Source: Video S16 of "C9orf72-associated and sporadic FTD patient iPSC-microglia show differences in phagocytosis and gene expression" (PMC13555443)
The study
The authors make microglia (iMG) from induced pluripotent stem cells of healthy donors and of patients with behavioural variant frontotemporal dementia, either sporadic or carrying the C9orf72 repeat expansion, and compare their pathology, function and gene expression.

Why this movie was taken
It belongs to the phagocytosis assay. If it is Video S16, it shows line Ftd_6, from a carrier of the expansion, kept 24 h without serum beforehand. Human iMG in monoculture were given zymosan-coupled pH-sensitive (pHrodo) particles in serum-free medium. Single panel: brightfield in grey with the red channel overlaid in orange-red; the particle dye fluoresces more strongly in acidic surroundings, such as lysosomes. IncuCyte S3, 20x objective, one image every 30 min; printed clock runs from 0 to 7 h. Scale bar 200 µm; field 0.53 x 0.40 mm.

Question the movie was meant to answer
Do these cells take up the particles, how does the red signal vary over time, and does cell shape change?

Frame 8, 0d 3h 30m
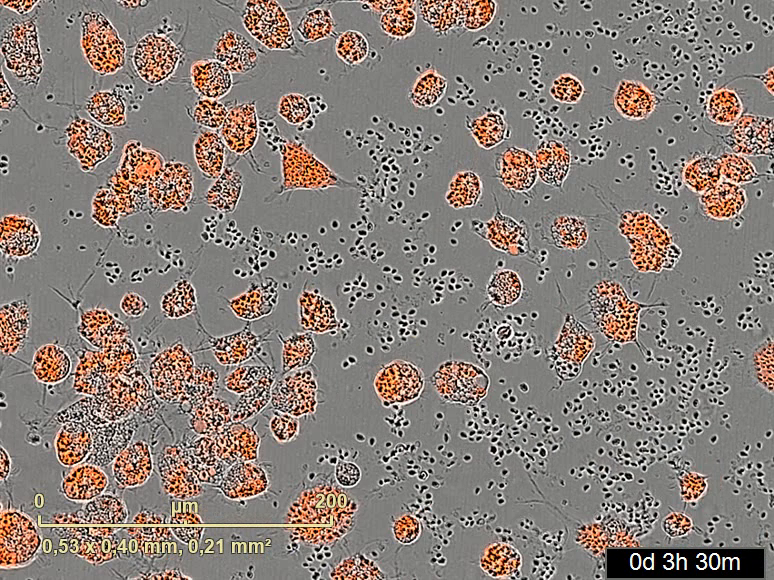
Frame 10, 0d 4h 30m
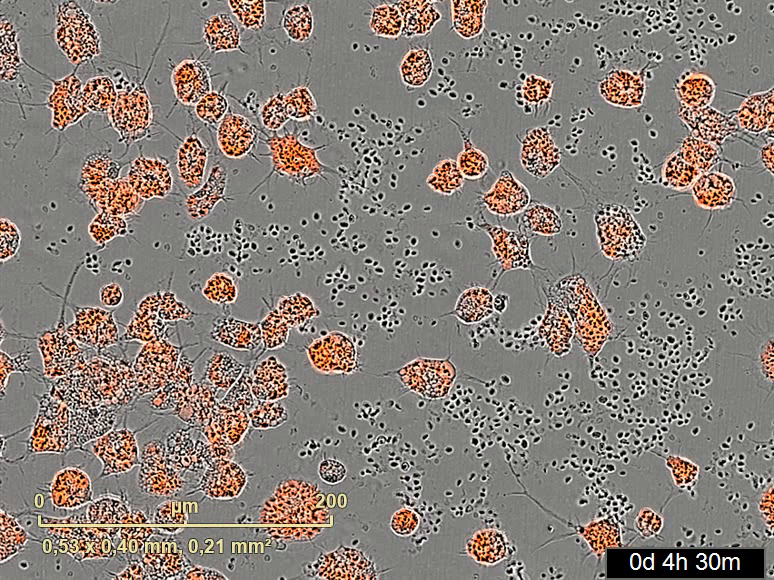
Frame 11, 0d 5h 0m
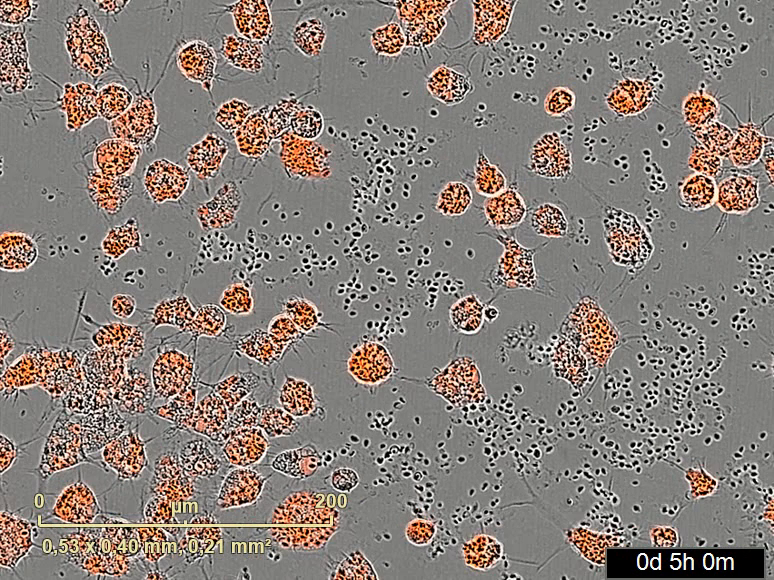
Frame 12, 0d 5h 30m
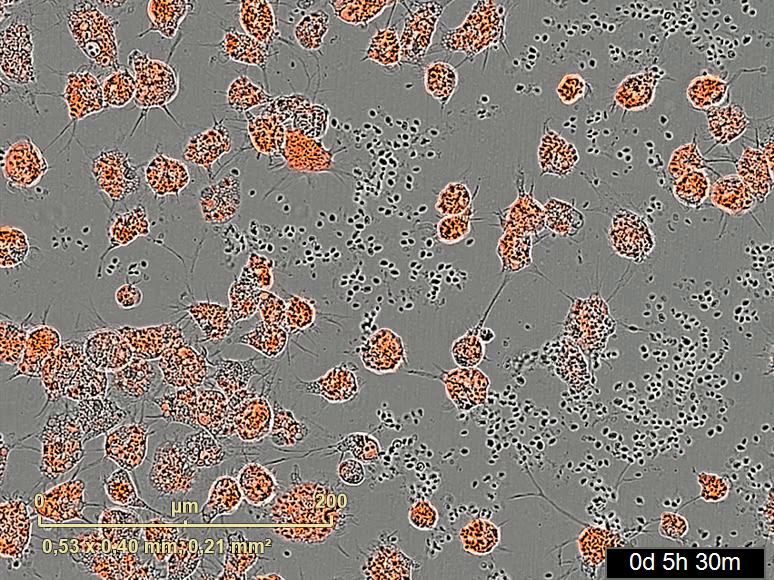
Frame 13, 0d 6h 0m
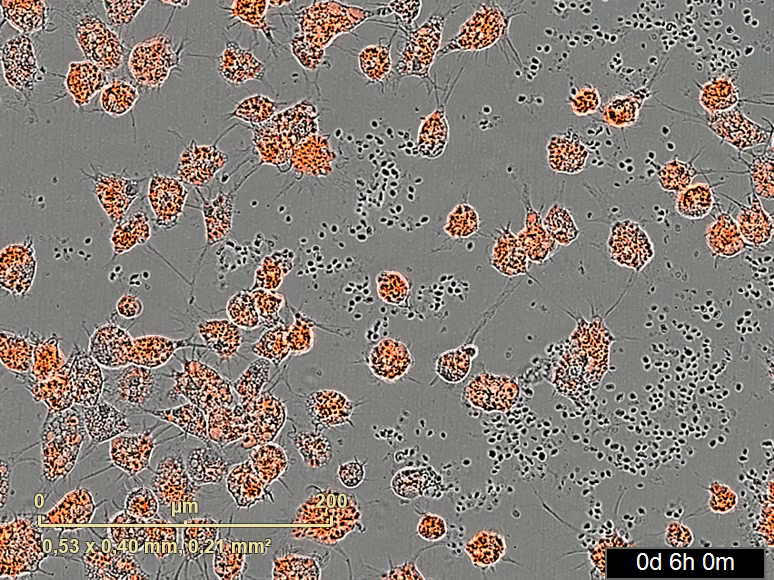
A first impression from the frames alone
A fresh dark meal is accompanied by dimming of older acidified cargo, then partial recovery. Frames: pHrodo fills the kidney-shaped cell at 3 h 30 min, falls strongly while dark granules spread from its edge to fill it by 5 h, then partly recovers by 6 h at nearly unchanged size. Inference: new particles may screen older cargo optically, or phagosome pH may rise transiently because proton pumps or lysosomes are shared out among many phagosomes. The second possibility would mean that acidification capacity limits repeated feeding.

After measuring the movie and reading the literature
Some microglia dim after eating more particles
In four hand-picked microglia in one movie, the glow of acid-sensing particles fell by half to four-fifths around the time unlit particles appeared inside, and in two of them it clearly came back in part; whether the older compartments really lost acidity was not tested and cannot be with this single dye.

The tests that would decide the cause, a pH-insensitive reference dye and separate labels for old and new cargo, are absent from this movie. What follows establishes dimming, not pH.

Human microglia here eat zymosan particles whose dye brightens in acid. A kidney-shaped cell full of bright cargo loses 78% of its total red between 3.5 and 5 h (162 to 35 thousand units), then returns to 47% by 7 h. Its area is steady during the fall, though a quarter smaller at 6 h. The loss appears at every matched grey level and without a gained halo, so overlay masking and simple blur do not explain it. The field dims too, but far less. Among 197 linked cell steps the median change was nil; this cell halved in one step.

Four of four hand-tracked cells in this movie dimmed by at least half as non-red granules increased; I chose two of them after seeing them, so this is no rate. Two clearly recovered in part, one only briefly, one not. None of five other movies gave a clear case by eye, though cells there were not measured and three had almost no free particles left by 4 h.

Several measurements count against a simple meal effect. About 17 particles beside the kidney-shaped cell vanished between 3 and 3.5 h as unlit granules budded there, yet its red fell only 3% in that interval. The large fall came later, when few further external particles went missing. Both cells of the pair at times held non-red granules with little or no dimming, and the bright comparison cell itself read lower at 5.5 h. Red also left the end of the kidney-shaped cell where no food was seen to enter: much of the dark crust may be old cargo that lost colour or moved.

I still hold a temporary loss of acidity most likely, at about 45%, since scattering particles should not remove four-fifths of wide-field light; screening or displacement stands at 25%. Pump sharing, fusion and membrane leakage are not separable.

The paper's text, Methods and Figure 6 legend report group totals only; I did not see the Figure 6 image. The nearest paper I opened shows transient phagosome pH rises from growing Candida (PMC6134096). What would be new is a similar loss around a further meal of inert particles, and that remains unproven.

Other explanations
1. Optical screening or upward displacement of old cargo (25%). For: dark layer advances from edge to centre; the display may clip weak spread-out light. Against: zymosan mainly scatters (established knowledge), yet integrated red drops 78% with no halo and at all grey levels.
2. Dye loss or digestion of old cargo, with later red from new particles (13%). For: recovery is only 47% and even. Against: abrupt onset while most red cells stay bright.
3. Loss, transfer or expulsion of cargo, or a cell mix-up between frames (12%). For: 30 min gaps. Against: outline, position and attached process continue from 3.5 h on; no red debris beside the cell.
4. Bleaching, focus or rescaling (5%). For: a modest field-wide fall. Against: far too small.
Membrane leakage is counted within the pH explanation.

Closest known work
Opened: PMC6134096 (Westman 2018). Same: macrophage phagosomes that were acid show transient pH rises, there measured by ratio imaging, with suggested membrane repair. Differs: caused by growing Candida hyphae in that phagosome, imaged every 5 s. Left as new, if real: cell-wide dimming around a further meal of inert particles, in human microglia.
Not opened, seen in search results only: PMC10121169 (Banerjee 2023, impaired phagocytosis in C9orf72 iPSC-microglia; the lower-signal remark is from the source paper); PMC12377716 (syntaxin-2, balance of uptake and clearance); PMC7829662 (review of phagosomal pH: pumping, counter-ions, leak); PMC10456865 and PMC13587647 (dual-reporter or ratiometric particles that could decide).
Seven title/abstract searches returned no paper on older phagosomes losing acidity when a cell feeds again; closed papers and full texts were not covered.

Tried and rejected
Overlay masking (rejected by matched grey levels); blur out of the cell (rejected by widened integrals); field-wide dimming as sole cause (rejected). Automatic segmentation and linking gave a background distribution, but several extreme steps coincide with large outline changes, so it was not used to count events or extended to other movies. Particle counting to prove the meal size was inconclusive and partly against the claim: packed granules are undercounted, and the visible supply after 3.5 h is too small for the non-red ones gained.

